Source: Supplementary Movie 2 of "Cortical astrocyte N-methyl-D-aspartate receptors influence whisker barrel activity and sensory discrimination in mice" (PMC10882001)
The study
The authors use a virus carrying shRNAs to knock down Grin1, the gene for the essential NMDA receptor subunit, only in astrocytes of the whisker barrel cortex of adult mice, and examine astrocyte and neuron calcium and touch discrimination.

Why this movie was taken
It is the Grin1 knockdown example, paired with a control movie. Two-photon imaging in vivo, cortical layer 2/3. Top row: astrocytes, membrane-tagged Lck-GCaMP6f, as heat map (left) and green (right). Bottom row: neurons, RCaMP1.07, as heat map and magenta, then an overlay. Both sensors brighten when calcium rises. A white * marks whisker stimulation (vibration at 90 Hz in the awake experiments). Yellow and white arrows mark neurons picked out by the authors. Time stamps are in seconds; the clock restarts and panels can be slightly out of step (the first frame reads 26.4, but 0.0 in the overlay). No scale bar.

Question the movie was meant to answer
With Grin1 knocked down in astrocytes, what do calcium signals in astrocytes and nearby neurons do with and without whisker stimulation, and where?

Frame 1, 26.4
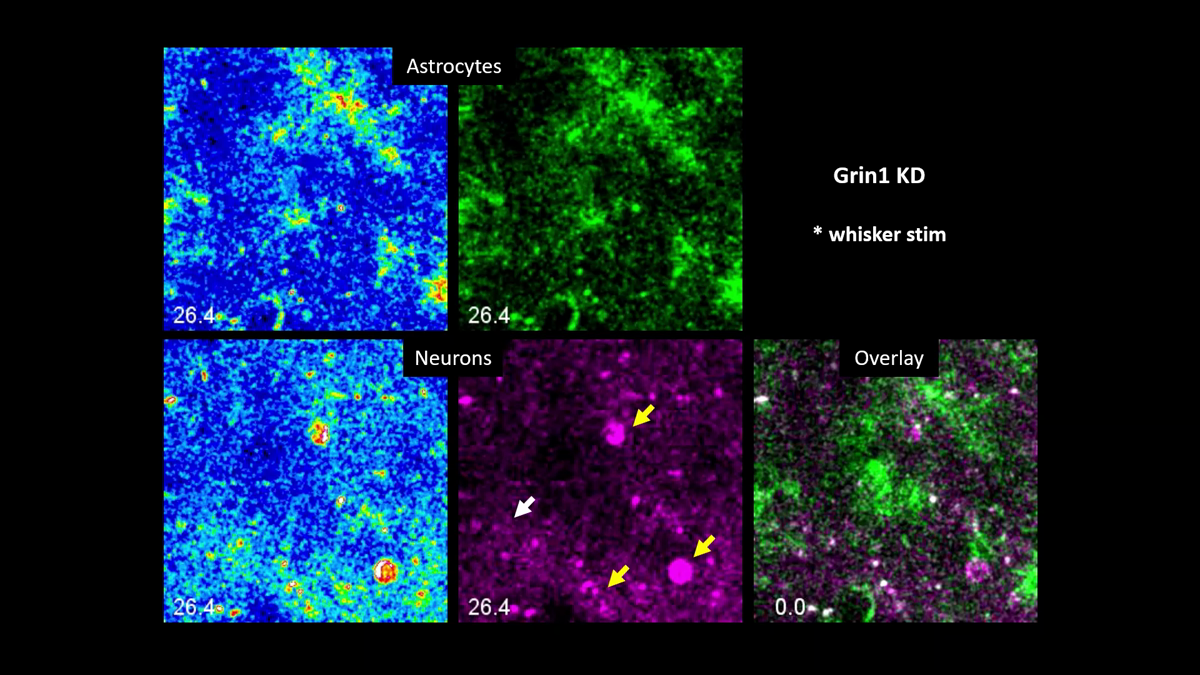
Layer 2/3 of the barrel cortex, which receives whisker touch, is being read out here in two cell types at once. Neurons fire and release glutamate, and calcium entering through voltage-gated channels lights RCaMP in their somata and processes. Astrocytes enclose synapses and vessels with fine processes, where membrane-tethered Lck-GCaMP6f reports local calcium, which can come from internal stores or through membrane channels. NMDA receptors, which need the Grin1 subunit, are one possible entry route; the experiment asks what astrocytes and their neuronal neighbours do when it is reduced in astrocytes alone.

No stimulus mark is showing, so this looks like ongoing activity. Two arrowed neurons have strongly raised somatic RCaMP signal, probably from recent spiking, while the cell at the white arrow is near background and the third yellow-arrowed one is only modestly bright. Astrocyte signal sits in separate patches, probably territories or parts of them, and in a curved band that is probably an endfoot along a vessel. The overlay, at clock 0.0, catches another moment: a central astrocyte patch is brighter and the lower arrowed neuron is a dimmer ring. Astrocyte calcium therefore seems to persist despite knockdown, although resting sensor brightness contributes, and one frame cannot show whether it is altered.

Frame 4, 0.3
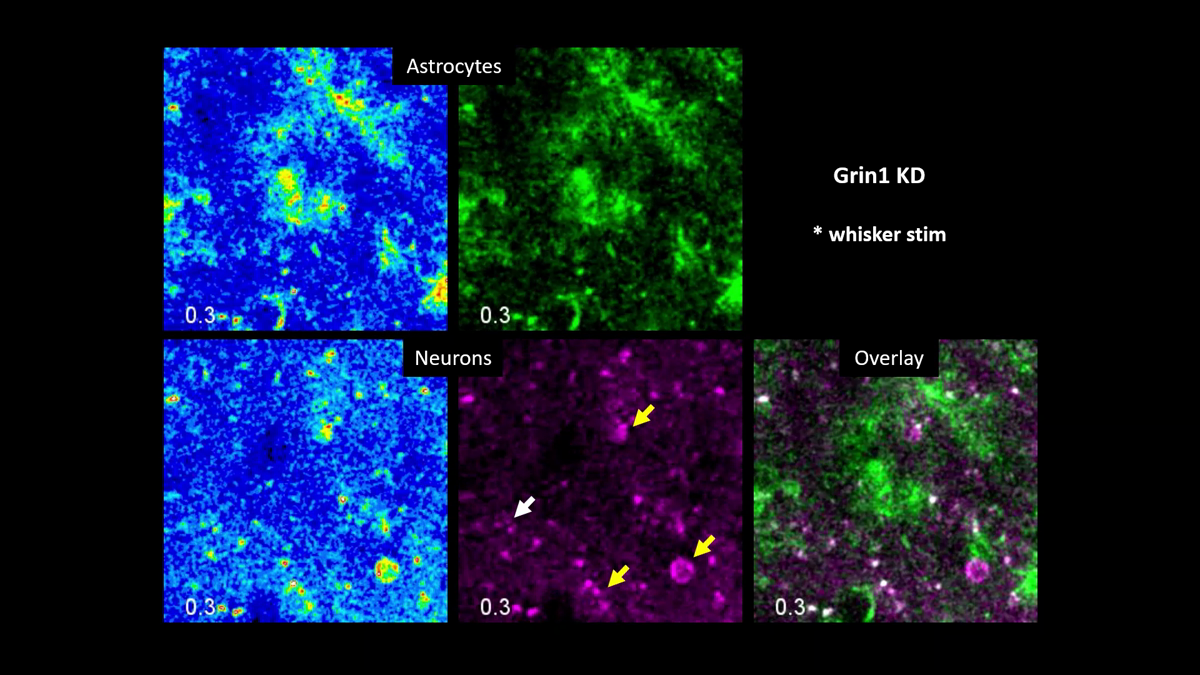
A central astrocyte has elevated calcium while the arrowed neurons are well below their 26.4 level, and no whisker stimulus is marked. Because the clock has restarted, this is a separate moment and not a change that took 0.3 s. Lck-GCaMP6f is bright in two adjoining lobes, probably the soma region and branches of one astrocyte or two neighbours, where only a small patch glowed at 26.4. The overlay shows the same lobes at 0.0 and 0.3, so the rise was already under way and its onset is unseen.

The two neurons that were bright at 26.4 now have weaker RCaMP signal. The one nearer the lower edge is a ring, as expected for a sensor largely kept out of the nucleus. Its signal still stands well above the tissue around it, so its calcium is probably intermediate and not at rest. Spontaneous astrocyte calcium therefore remains possible after knockdown, perhaps through internal stores or other channels. The cell at the edge of the field looks similar at both times, so much of its brightness may be baseline.

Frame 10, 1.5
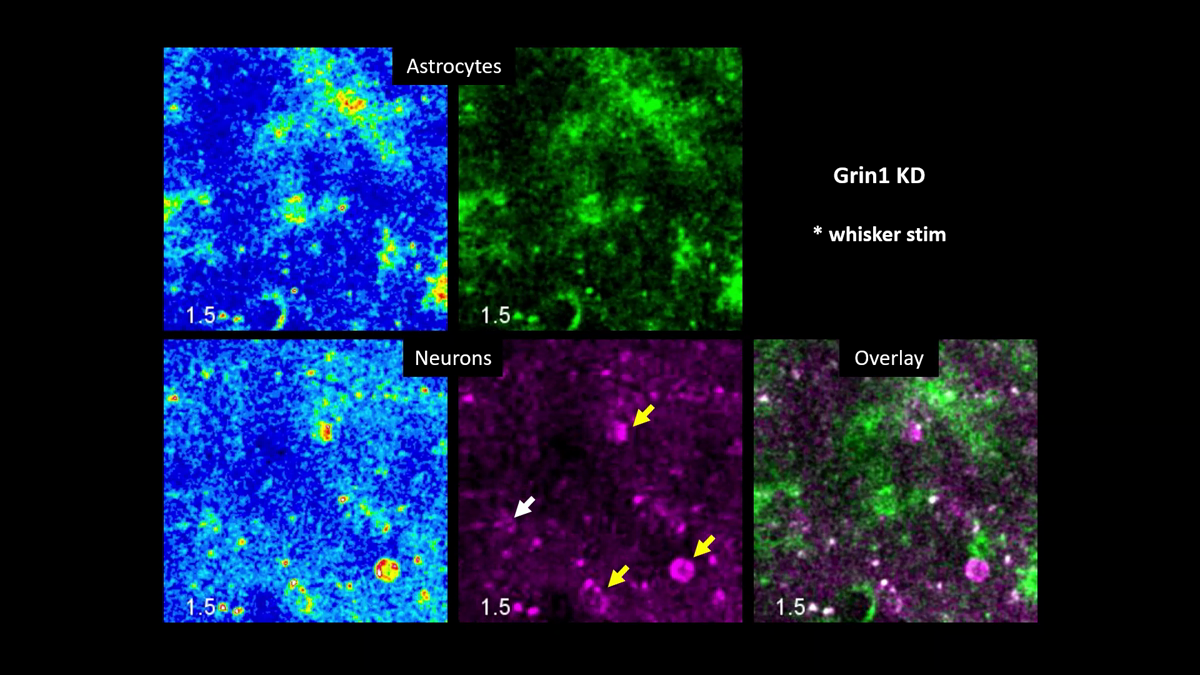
The central astrocyte is clearing its calcium while nearby neurons become more active, with no stimulus marked. Lck-GCaMP6f falls first in the upper lobe, mostly by 0.9, and then in the outer part of the lower lobe, while a compact patch of that lobe holds its level to 1.5, so the regions behave as partly separate compartments. Pumps returning calcium to the ER or exporting it across the membrane probably drive the fall, which ends the visible part of a spontaneous event within about a second.

The two processes overlap: RCaMP in the right yellow-arrowed soma climbs throughout, while the upper soma and the surrounding neuropil rise mainly after 0.9, when the third arrowed cell emerges as a faint ring. This joint rise suggests a spontaneous bout of network activity, with spiking in a few cells and calcium entry into many fine processes; slight tissue movement could contribute. The white-arrowed cell gains little more than its surroundings.

The central astrocyte does not follow this neuronal rise. The hot spot in the band above it does strengthen. It has branches running from it and no lumen beside it, so it is probably the body of a second astrocyte starting its own calcium rise.

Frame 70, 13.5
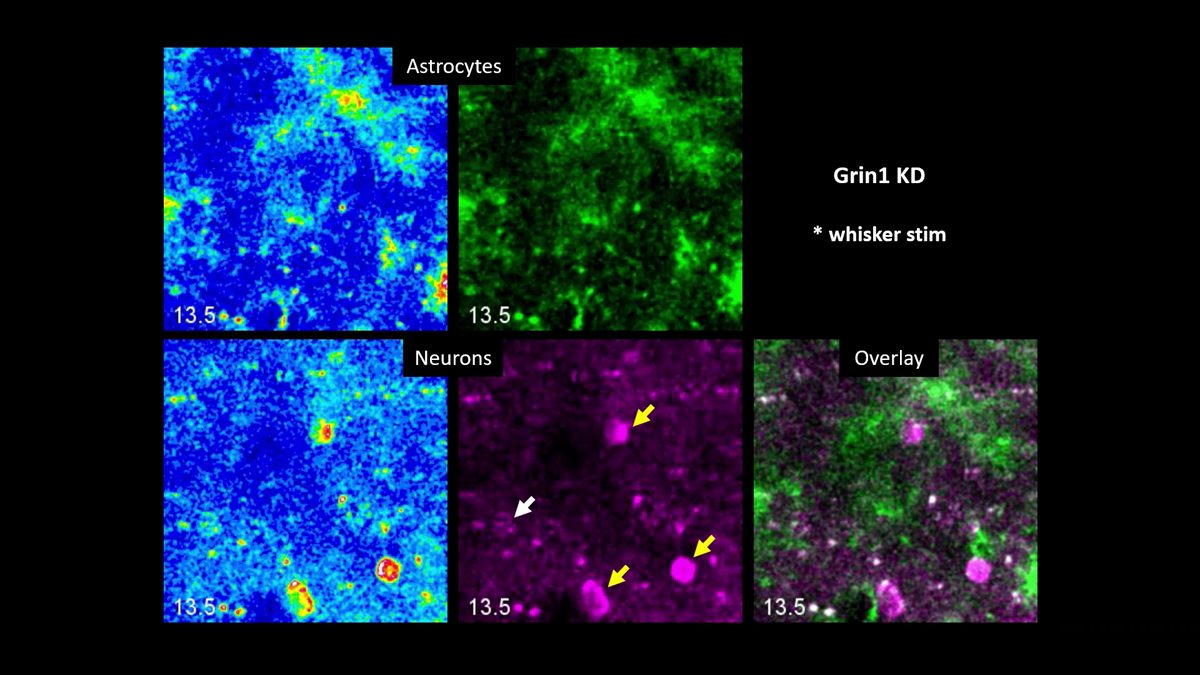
Whisker touch recruits a different neuron from those active at rest, while astrocyte calcium changes only in small, separate places. The upper astrocyte's hot spot flares into a soma-sized patch by 3.3, before the stimulus mark (3.9 to 12.0), stays bright to about 5 and has mostly faded by 6. That supports an astrocyte body with branches.

The white-arrowed neuron builds an RCaMP ring from about 4.5, strongest from 5.1 to 6.3, fades by 7.5 and returns more weakly near 8.4, as nearby neuropil also rises and falls. This fits a touch response that adapts and partly recurs. The right yellow-arrowed soma has been falling since about 2, well before touch, is barely visible near 10 and recovers from 10.5 with the mark still on. All three yellow-arrowed somata are bright at 13.5; a jerk of the tissue near 12.9 may contribute in the lower one.

Beyond the upper astrocyte, at the corner of the field, Lck-GCaMP6f rises from about 3.3 to a peak near 4.8, followed by an adjoining patch that peaks near 6.6 and is gone by 10. Because successive frames share about a second of signal, that start cannot be placed before or after touch onset. A patch on the upper astrocyte's far arm grows from 11.4 and is strong at 13.5. These are probably local astrocyte events, and one trial cannot tie them to touch or to Grin1.

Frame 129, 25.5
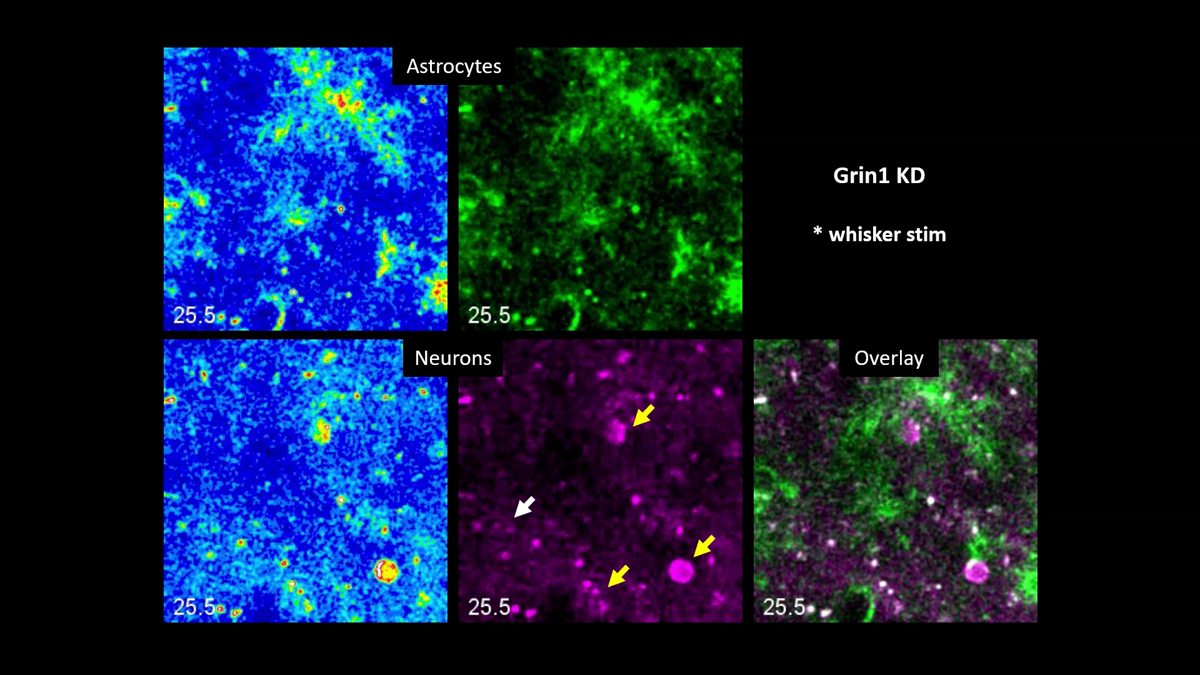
The neurons have settled into individual patterns of ongoing activity with no stimulus marked, while the astrocytes lose one local signal and show at most one weak new one. The right yellow-arrowed soma holds strong RCaMP signal throughout. Because it was near background during stimulation, this is not just sensor brightness and probably reflects repeated spiking. The upper cell dips near 18.9 and has recovered by 20.1. The lower one dims within about a second of 13.5 and then brightens only briefly, near 15, 17.4, 18.9 and most strongly 22.5. Several of these flashes coincide with small jerks of the tissue, so either the soma moves in and out of focus or the same movements accompany its firing. The white-arrowed cell stays quiet, in keeping with a response tied to touch.

The Lck-GCaMP6f patch on the upper astrocyte's far arm fades by 15.9, after about four seconds, as expected when calcium is pumped away. A side branch of the same cell brightens modestly around 20 to 21. Sensor also outlines a rim around a dark lumen beside the lower neuron, probably an endfoot on a vessel. Sustained firing nearby therefore evokes no broad astrocyte rise here, though this alone cannot be assigned to Grin1 loss.

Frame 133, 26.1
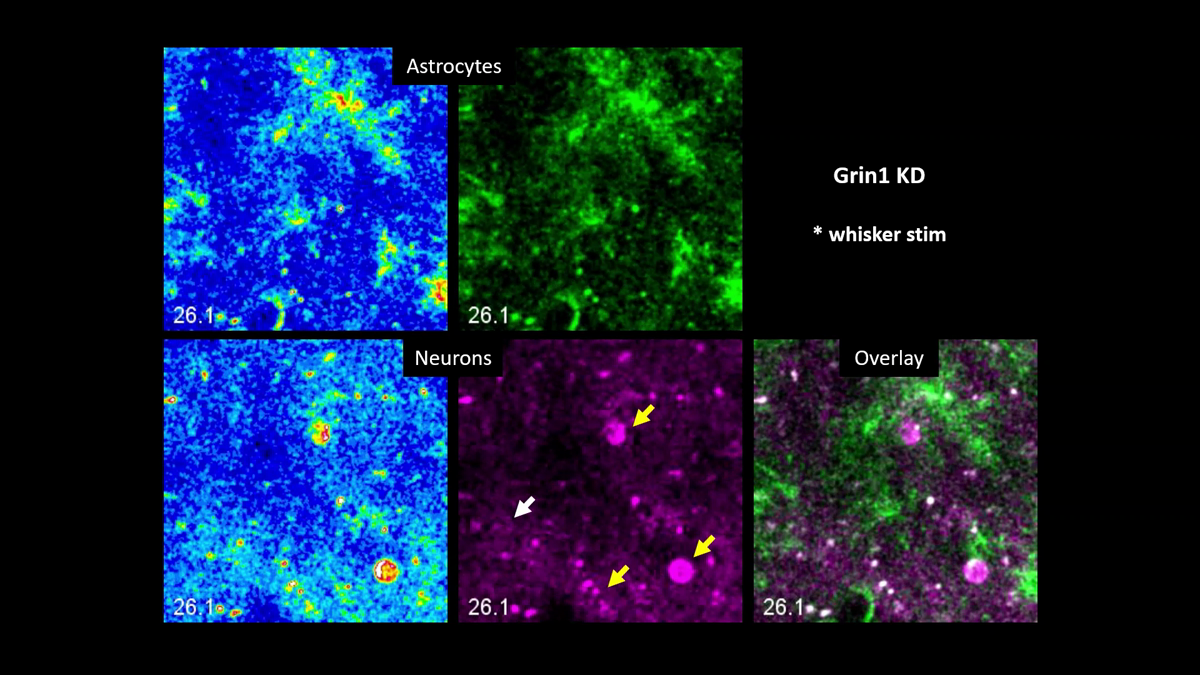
The neurons are starting another small bout of shared activity, with no stimulus marked and no matching astrocyte response yet. Within 0.6 s, RCaMP strengthens in the upper yellow-arrowed soma, rises a little further in the already active right one, and brightens modestly through the neuropil, most clearly near the lower neurons. This probably reflects spiking in these cells plus calcium entry into many fine processes, as in the bout near 1.5. The lower yellow-arrowed soma and the white-arrowed cell do not clearly join, so recruitment is selective.

Lck-GCaMP6f stays essentially unchanged in the upper astrocyte, the central patch and the perivascular rim. Astrocytes here therefore do not follow neuronal calcium rises promptly, although a slower response would be missed and the control is needed to implicate Grin1.

The pattern closely resembles the opening 26.4 frame, which was therefore probably the end of this recording rather than a moment preceding the central astrocyte event.

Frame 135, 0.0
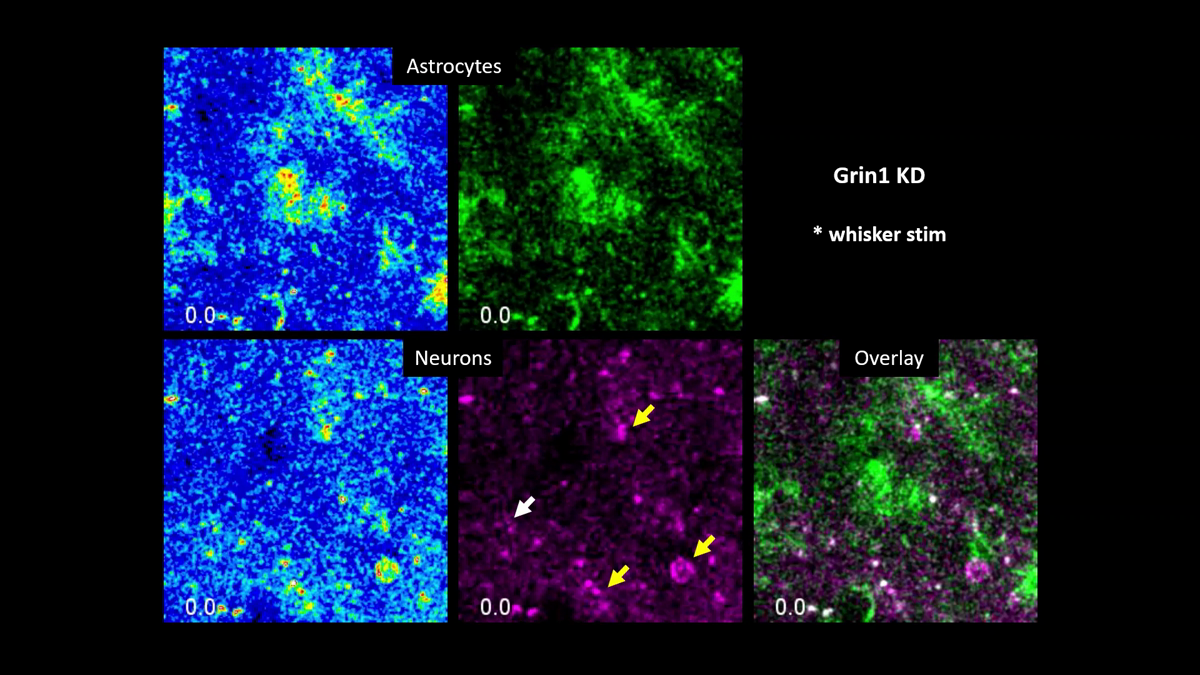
The clock has restarted, so the neurons falling quiet and the central astrocyte lighting up are not one response following the other. The two-lobed Lck-GCaMP6f pattern matches the start seen earlier, so this is most likely the same recording replayed rather than a second event.

With the panels now in step, the central astrocyte already has high calcium at 0.0, strongest in its upper lobe, while the right yellow-arrowed neuron is a dim RCaMP ring and the upper one has only a small bright part. The astrocyte event was therefore under way before the neuronal bout near 1.5, which cannot have triggered it; earlier activity could have. Internal-store release or residual receptor function might supply the calcium.

At 26.1 the reverse held, with strong neuronal signal and a dim central astrocyte. Local astrocyte and neuronal calcium can thus rise separately here, but attributing this to Grin1 loss needs the control. The edge cell is bright at both times, supporting a largely baseline signal there.

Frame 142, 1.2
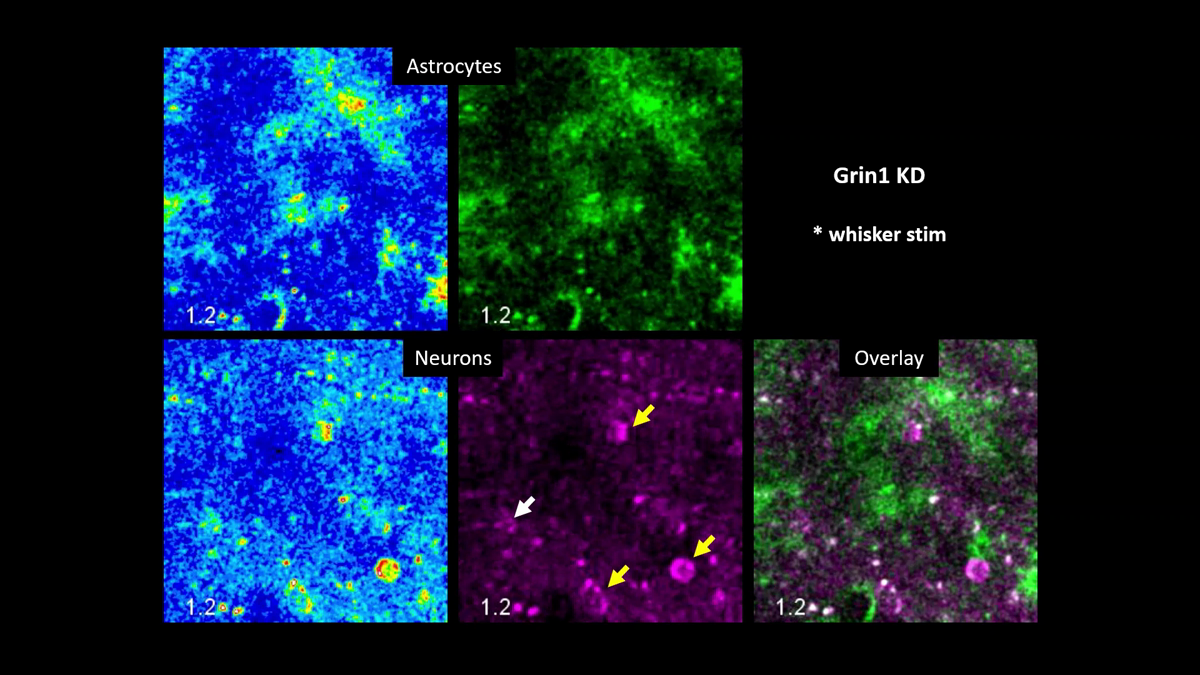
The central astrocyte is ending its spontaneous calcium event while a second astrocyte above it begins to rise, so neighbouring astrocytes are on separate schedules. This is the replayed stretch, so it adds timing detail, not a repeat of the event. In the central cell, Lck-GCaMP6f in the upper lobe has clearly dropped by 0.6 and is near background at 1.2, leaving a dimmer lower lobe. The upper astrocyte's hot spot meanwhile grows into a compact patch, which now looks like the early phase of its flare at 3.3.

The right yellow-arrowed neuron brightens steadily over the same second, with diffuse neuropil joining by 1.2, so astrocyte clearance and this neuron's rise run side by side in opposite directions and neither clearly leads. The RCaMP beads that appear in a row above the upper neuron lie along one scan line with a displaced copy of a bright granule, so a brief jerk of the tissue explains them better than an active axon. The lower neuron's faint ring could share that cause, but the right soma's rise is less likely to, because its outline is unchanged.

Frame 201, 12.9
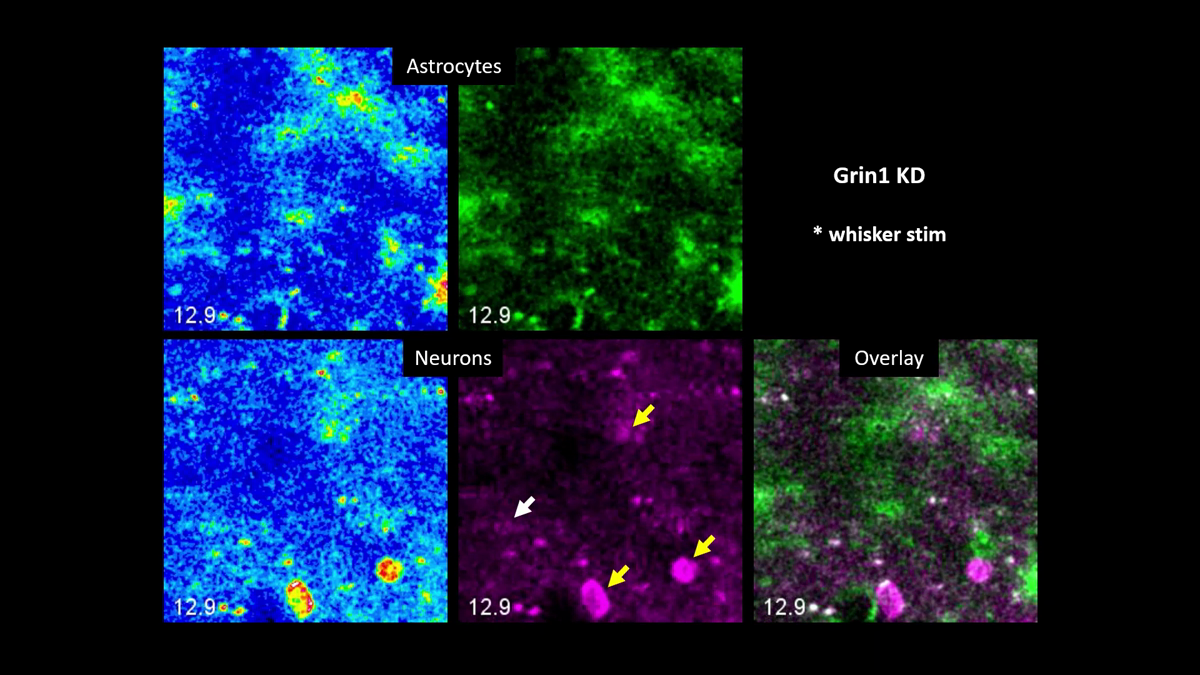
The right and lower yellow-arrowed neurons are strongly active just after whisker stimulation ends, while the upper astrocyte finishes a flare that began before it. In this replay, that astrocyte is near its peak at 2.7 with no stimulus marked and is only a little past it at 5.1, with the mark on; most of the fall comes between about 5 and 6. Touch therefore did not start the event, although it could have prolonged it. At 5.1 the field's corner beyond this cell also shows a bright Lck-GCaMP6f patch that was faint at 2.7.

The upper and right neurons fall from strong RCaMP at 2.7 to a low level by 5.1. The right one had already lost more than half its signal when the mark appeared at 3.9, and the white-arrowed cell's ring builds only from about 4.5. Inhibition driven by that cell therefore cannot explain the start of the decline. The right neuron returns as a ring at 10.8, before the mark disappears, so its recovery is not purely an offset response.

Lck-GCaMP6f also brightens on the upper astrocyte's far arm. The patch starts near 11.4 and has risen by about half before the tissue jerks near 12.9, so a local calcium rise is more likely than a focal shift. That jerk, which breaks up the perivascular rim, may exaggerate the lower neuron's rise.

